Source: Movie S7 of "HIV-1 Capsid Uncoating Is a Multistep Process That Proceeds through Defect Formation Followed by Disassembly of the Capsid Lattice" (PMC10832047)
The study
The authors attach a small dye directly to the HIV-1 capsid protein (labelled protein is called CA*) and follow single viral cores in living cells to learn where and how the capsid shell comes apart (uncoating).

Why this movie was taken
It follows labelled cores and reporter expression in the same living cell. The cell is a human osteosarcoma-derived GHOST(3) cell expressing SNAP-Lamin B1, infected at low dose with VSV-G pseudotyped virus carrying CA* (SiR-tetrazine dye) mixed with unlabelled CA. Both virus and cell carry a GFP reporter; GFP, shown in red, reports viral gene expression. Blue is most likely the lamin (nuclear envelope) and green most likely CA*; the frames have no colour key. A red arrowhead is drawn on some frames. Single panel, aphidicolin present to block division. The clock reads 01:25 to 13:38, probably hours:minutes after infection. The matching figure gives about 18 min per frame; the movie's interval is not stated. Scale bar 5 µm.

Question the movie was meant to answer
What happens to the labelled cores over time, where, and does the same cell express the reporter?

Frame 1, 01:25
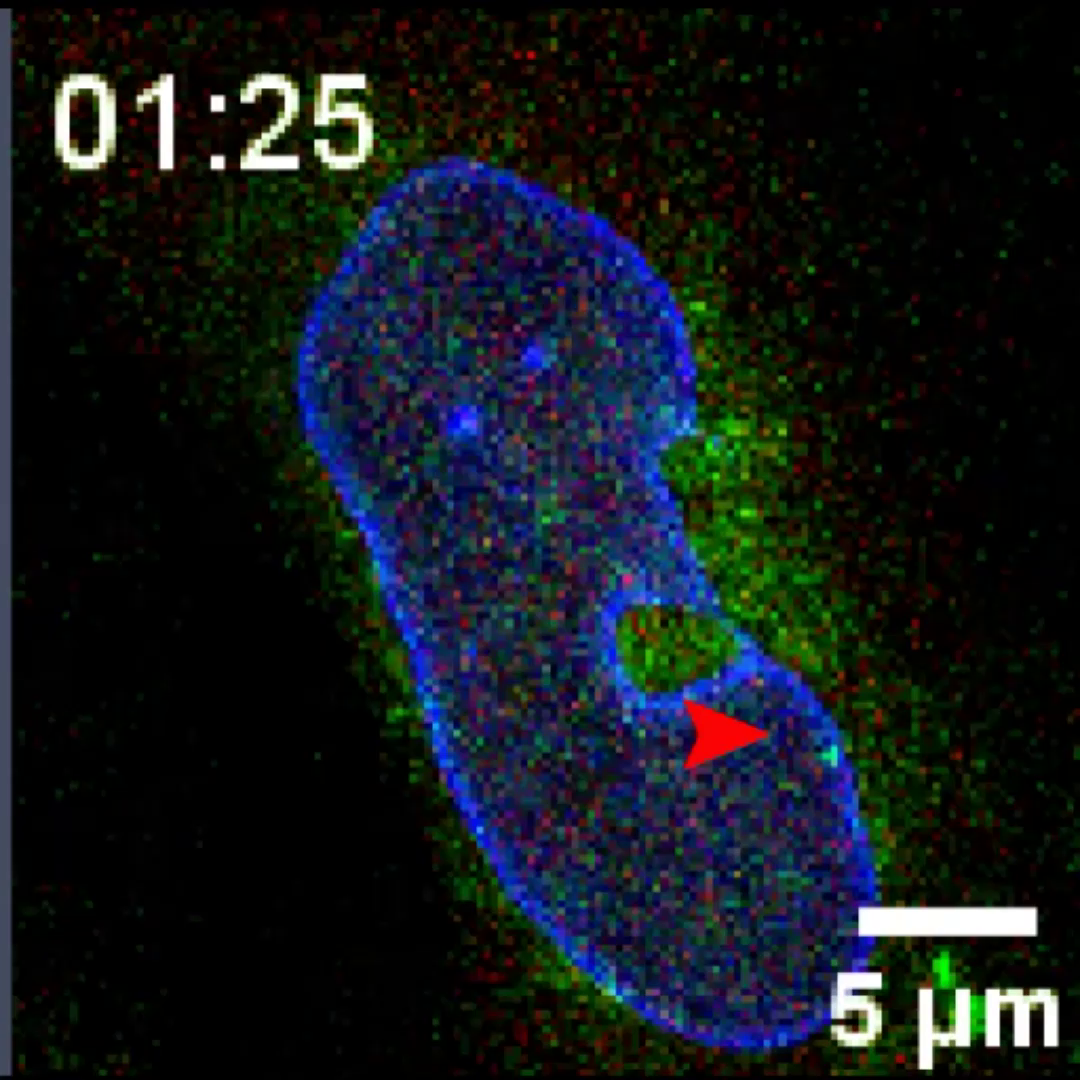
The system is a human GHOST(3) cell in the early phase of HIV-1 infection, when a viral core must deliver its genome into an intact, non-dividing nucleus. The core is a shell of roughly 1,500 CA proteins around the RNA genome, reverse transcriptase and integrase. Other work shows that VSV-G delivers cores through endosomes, that they travel to the nuclear envelope, and that they dock at pores through CA contacts with nucleoporins; CPSF6 then helps draw them deeper inside. Where the shell opens, and whether it does so in one step or gradually, is what CA* should reveal: lost dye would report lost capsid protein, while later GFP would report viral gene expression in this cell, though not which core caused it.

At 01:25 the SNAP-Lamin B1 rim is continuous, as expected with aphidicolin blocking division, and it folds around a pocket that is probably cytoplasm. The arrowhead marks a small CA* spot on the lamin rim, probably a core docked at the envelope, although one optical plane cannot separate docking from early entry. Another bright CA* signal lies outside the nucleus. Weak CA*-channel haze in the surrounding cytoplasm could be free dye, stray CA or autofluorescence. GFP is at noise level, so the reporter is still silent.

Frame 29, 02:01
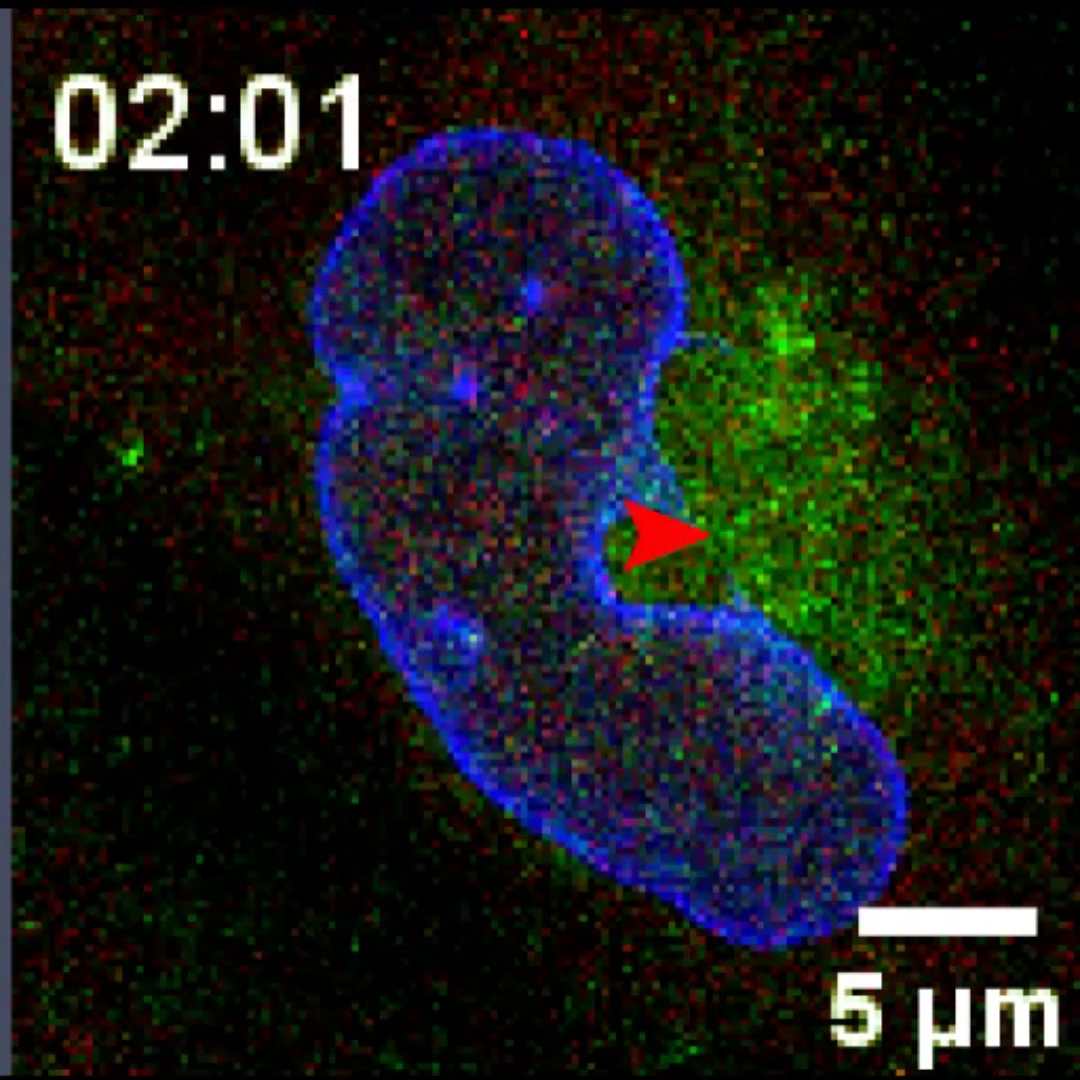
The core stays attached to the nuclear envelope while the nucleus bends around it. The CA* spot remains on the lamin rim at 01:25, 01:43 and 02:01, travelling with that stretch of envelope as the nucleus curves and indents. Staying with a moving surface favours physical docking over chance overlap, probably at a pore through CA contacts with nucleoporins. Other live-imaging work finds that viral complexes rest at the envelope for about 1.5 hours on average, with wide spread [PMC5578721]; this one has been there at least half an hour, having arrived before the movie begins. The spot shows no clear loss of signal beyond noise, so there is no sign yet of large-scale CA* loss; the rim is blurred here, so partial entry remains possible. At the last moment the arrowhead sits over the cleft, but the spot is still on the rim.

The lamin-lined pocket now opens outward, supporting its reading as cytoplasm. Cytoskeletal forces probably reshape the nucleus, though a focus shift could contribute. CA*-channel haze gathers beside the cleft, perhaps in endosomes. GFP remains at noise level, as expected this early.

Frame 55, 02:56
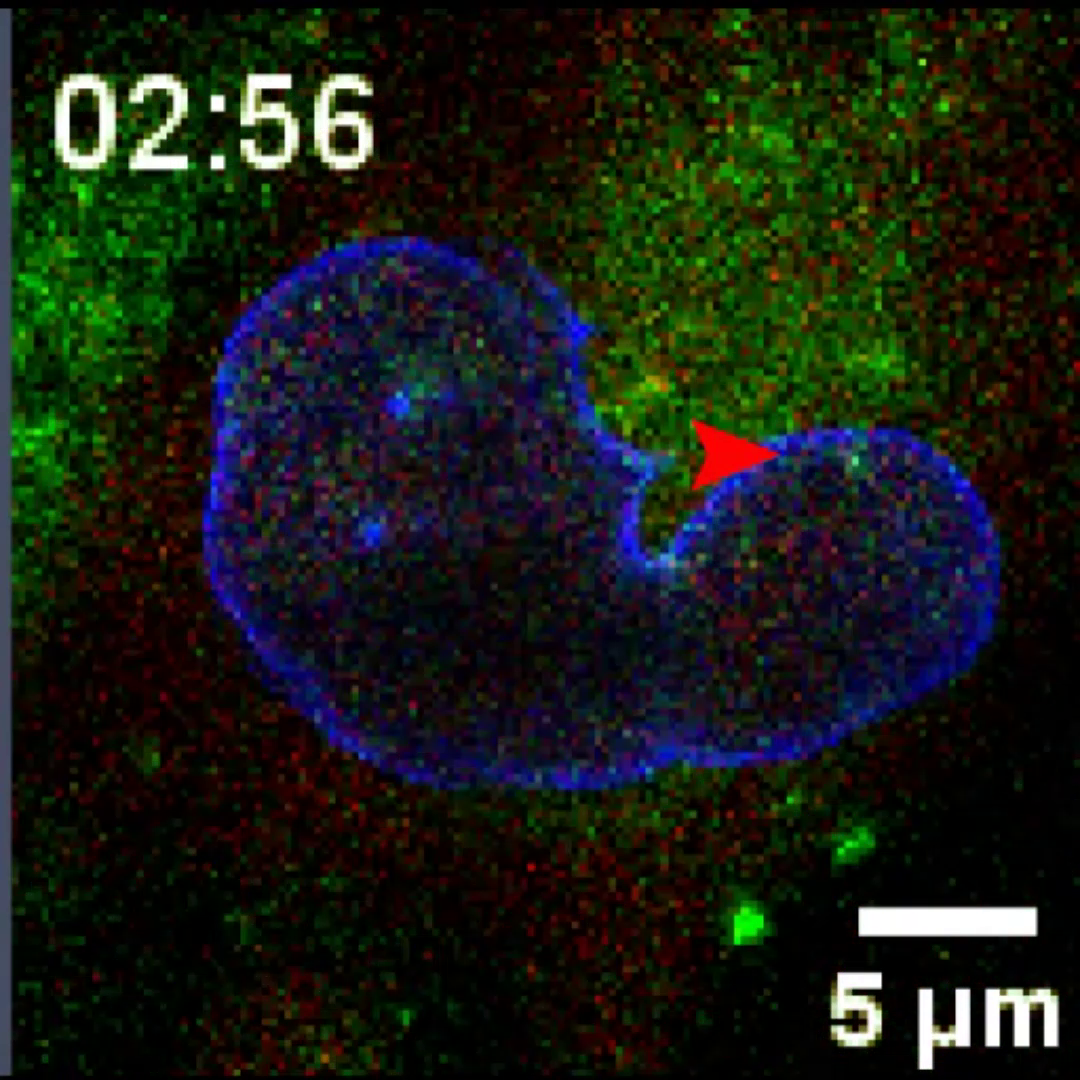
The core has probably just crossed the nuclear envelope, and it still carries CA*. The spot that rode on the lamin rim at 02:01 lies at its inner edge by 02:20, when the authors mark "Entry". By 02:38 it is already clear of the rim, and at 02:38 and 02:56 it sits roughly 0.7 to 0.9 µm inside the same lobe. The lamin rim stays continuous, so the core most likely passed through a pore rather than a rupture.

A clear CA* spot persists, at about 80% of its average signal while docked, a difference within the scatter between time points. That argues against wholesale shell loss at the pore. Earlier work that detected CA indirectly found about 2.5-fold less on nuclear complexes [PMC5578721]; no drop of that size is seen here. Loss of a smaller share could still hide in noise and focus changes, and a spot alone does not prove a closed shell. Other work shows that CPSF6 binds docked cores and promotes their import [PMC13223229]. That probably happens here, although CPSF6 is unlabelled.

The nucleus bends sharply and the core moves with its lobe, so most of its displacement is probably nuclear motion, not travel through chromatin. GFP stays at noise level: entry precedes any detectable expression.

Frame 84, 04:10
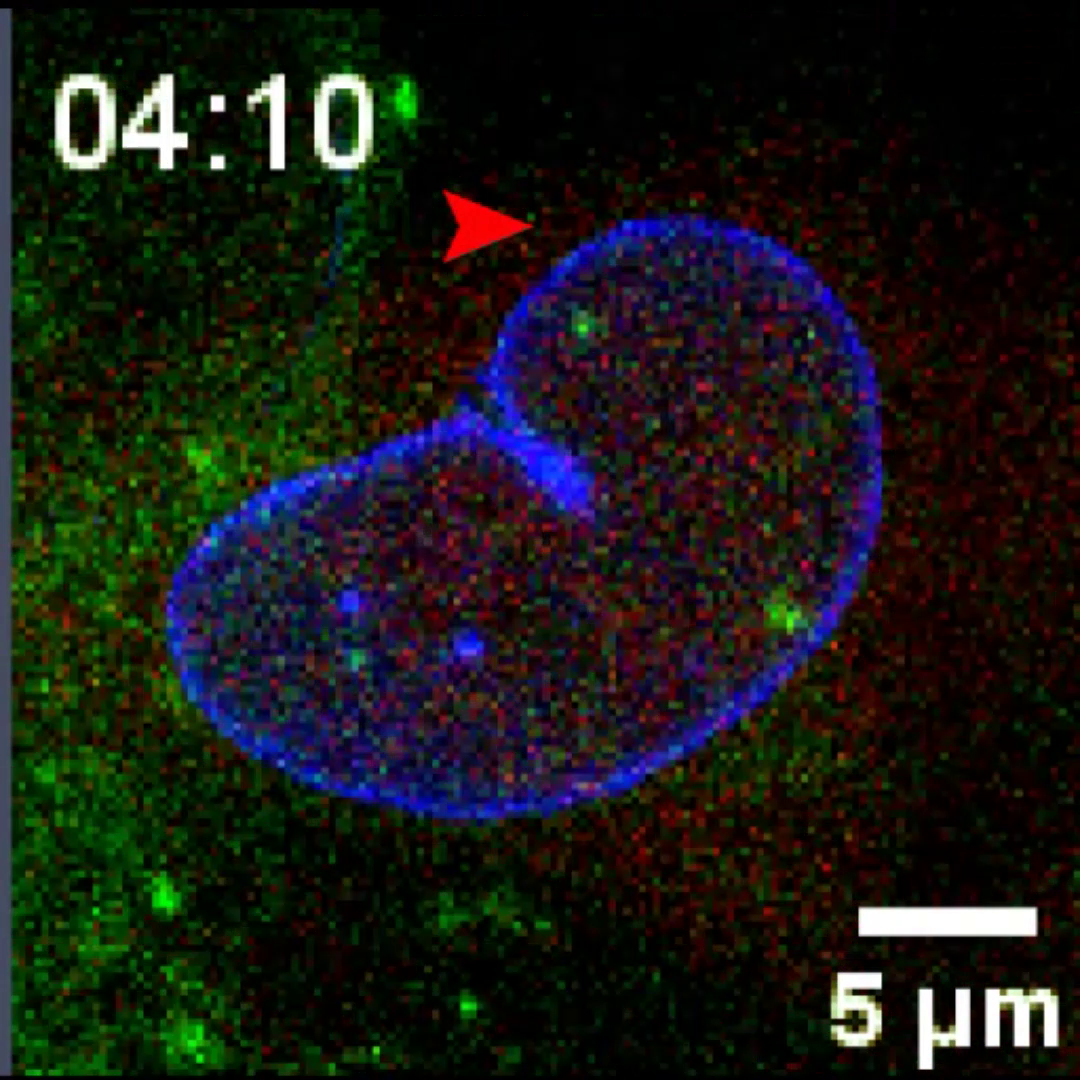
The core is now clearly inside the nucleus and moving slowly deeper, still carrying CA*. Its spot shifts from roughly 0.7 µm inside the lamin rim at 02:56 to about 1.5 µm by 04:10, and stays in the same lobe as the nucleus first straightens and then folds tightly. This growing separation from the envelope strengthens the entry reading. The slow pace suggests confined movement through chromatin, probably helped by CPSF6 releasing the core from the pore; other work shows CPSF6 guiding cores toward nuclear speckles, neither of which is labelled here.

The CA* signal shows no sustained fall, so most labelled capsid protein probably remains with the core. Its stretched shape at 03:51 is brief and could be motion or noise, not opening.

By 04:10 the fold's lamin walls press together, squeezing out the cytoplasm between them. Another CA* spot appears inside the opposite rim, possibly a second core entering focus. GFP shows no sustained rise.

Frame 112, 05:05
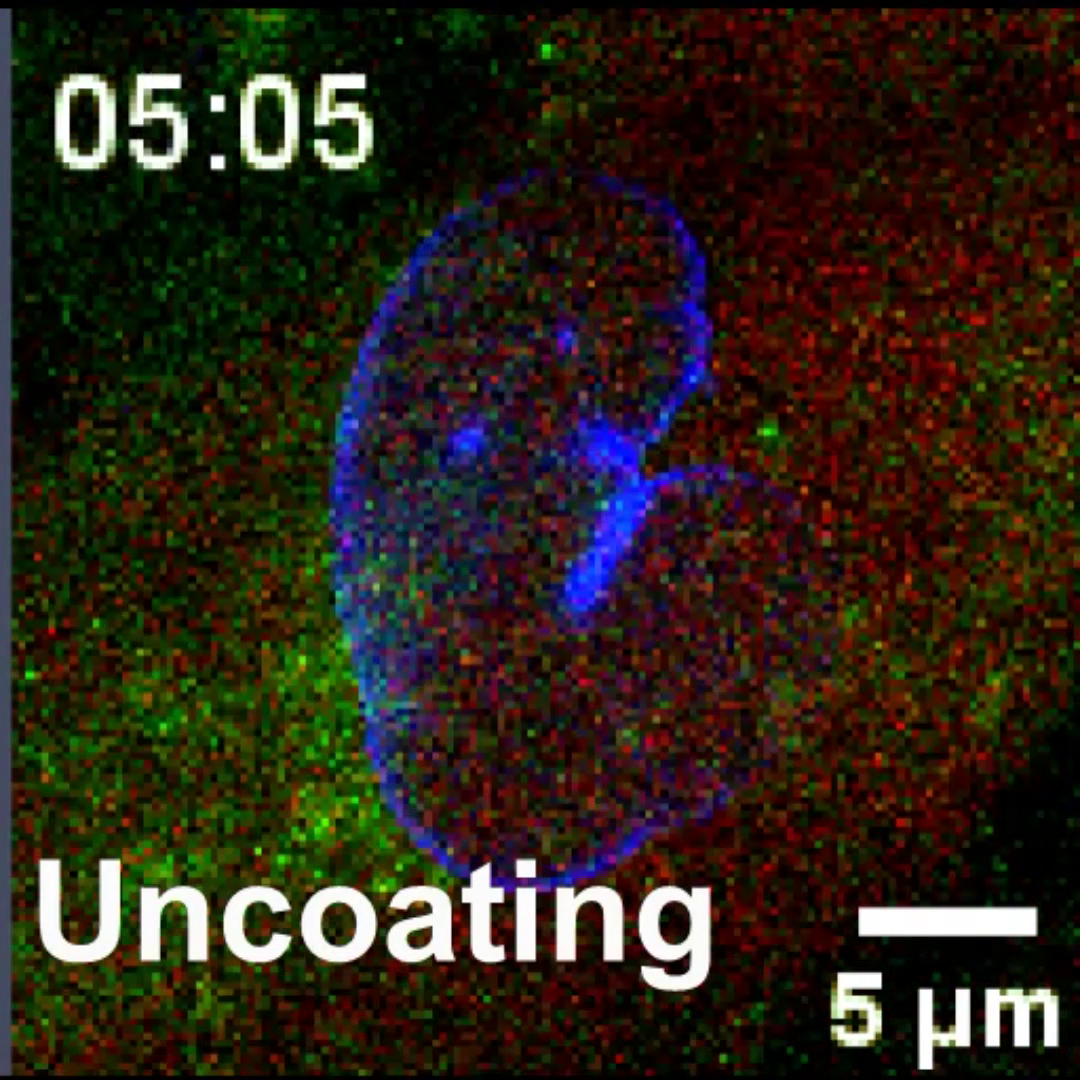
The core has probably lost most of its labelled capsid protein inside the nucleus. The authors' "Uncoating" label first appears at 04:46 and stays through 05:05. A small CA* spot remains in the same lobe at 04:28, at about three quarters of its 04:10 signal. At 04:46 only a weak, diffuse trace lies along the rim, and by 05:05 no distinct spot stands out there. The compact signal was therefore lost within one sampling step of about 18 minutes, too coarse to separate sudden collapse from stepwise loss. In other work, reverse transcription weakens the shell until it breaks, perhaps because stiff double-stranded DNA stresses it [PMC8466977]; that is probably the trigger here. Freed CA would diffuse away unseen.

Cytoplasmic CA* signal persists, so general bleaching is unlikely. However, the nucleus rotates and this lobe's lamin fades at 05:05, so a core leaving focus remains possible.

At 04:28 the spot lies only 0.3 to 0.5 µm inside the rim, which weakens my earlier claim of steady inward travel. The GFP-channel background is slightly higher in nucleus and cytoplasm alike, but not clearly enough to call expression.

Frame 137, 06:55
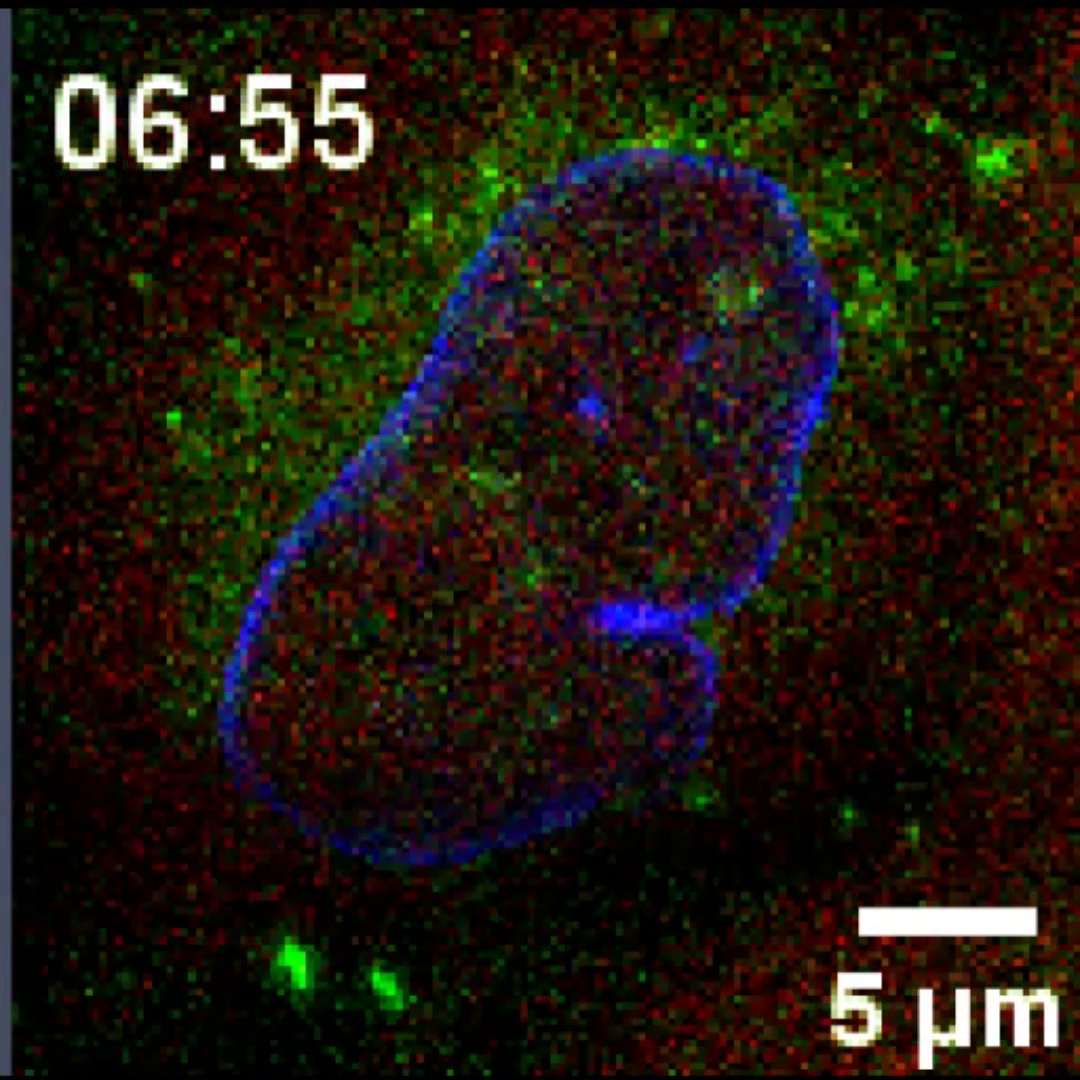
No trackable core reappears, which is compatible with shell loss but does not settle it. The lobe that held the core has a sharp lamin rim again from 05:23, yet nothing compact persists there from one time point to the next. Single-time specks do occur: one at 05:23, more than 2 µm inside the rim and about as strong as the core was at 04:28, and a brighter one beside the fold at 06:00. Neither lies where the core was last seen or has a match at the next time point. They could be remnants, other cores, or the same core passing through focus, so they weaken the uncoating reading somewhat.

A CA* body about 1 µm wide, three to four times brighter than the core, lies just outside this lobe's tip at 06:18 and overlaps the rim at 06:36; two bodies lie beyond the lobe at 06:55. They are too bright to be the tracked core returning, and are probably endosomes or virus clumps in the cytoplasm. They show the dye is still detectable, arguing against general bleaching.

The viral genome is unlabelled. If it has been released, transcription must follow before GFP accumulates. GFP remains at background in this cell. A faint, granular CA*-channel patch in the other lobe, strongest at 06:36, is too diffuse to call a core. The lamin fold looks shorter by 06:36 to 06:55, so the nucleus may be unfolding slightly.

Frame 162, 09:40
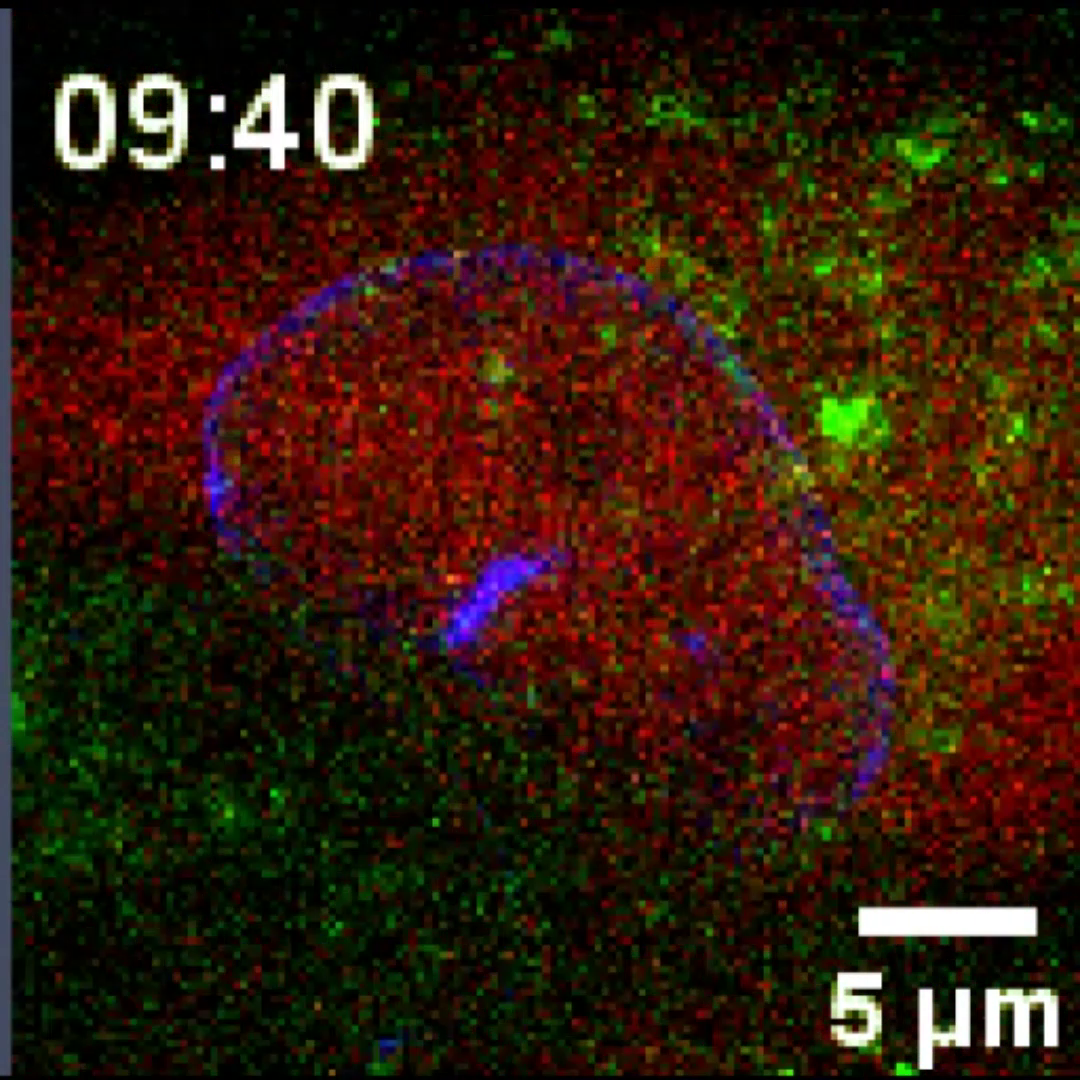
The cell has now switched on its GFP reporter, the first sign that viral genes are being expressed here. Nuclear signal stays within its earlier background range through 08:26, edges above it at 08:45 to 09:03, and by 09:40 is roughly twice its level at 08:08. The brighter patch beside the nucleus from 06:55 to 08:45 is probably a neighbouring cell: a dark gap separates it at 07:50, while cytoplasm on the nucleus's other side stays at background. GFP is small enough to diffuse through nuclear pores, so it reports expression by the whole cell, not the transcription site.

The viral GFP gene may be active. The cell's own reporter in GHOST cells answers to viral Tat, so it probably amplifies the signal. Expression follows the first "Uncoating" mark by roughly 4 hours, leaving time for integration, transcription and GFP maturation. This order fits the lost core being productive, but another core could be responsible, and unintegrated DNA can express weakly.

The nucleus gains extra folds at 07:13 and 07:31, then rotates, so the core's former lobe now points the opposite way. A bright CA* body lies over that lobe at 08:26 only. At about 1 µm and some three times the core's signal, it is probably cytoplasmic material above or below the nucleus, as is the bright body at 07:31. Most of the nucleus leaves the plane at 09:21, so the patchy rim at 09:40 probably reflects focus, not rupture.

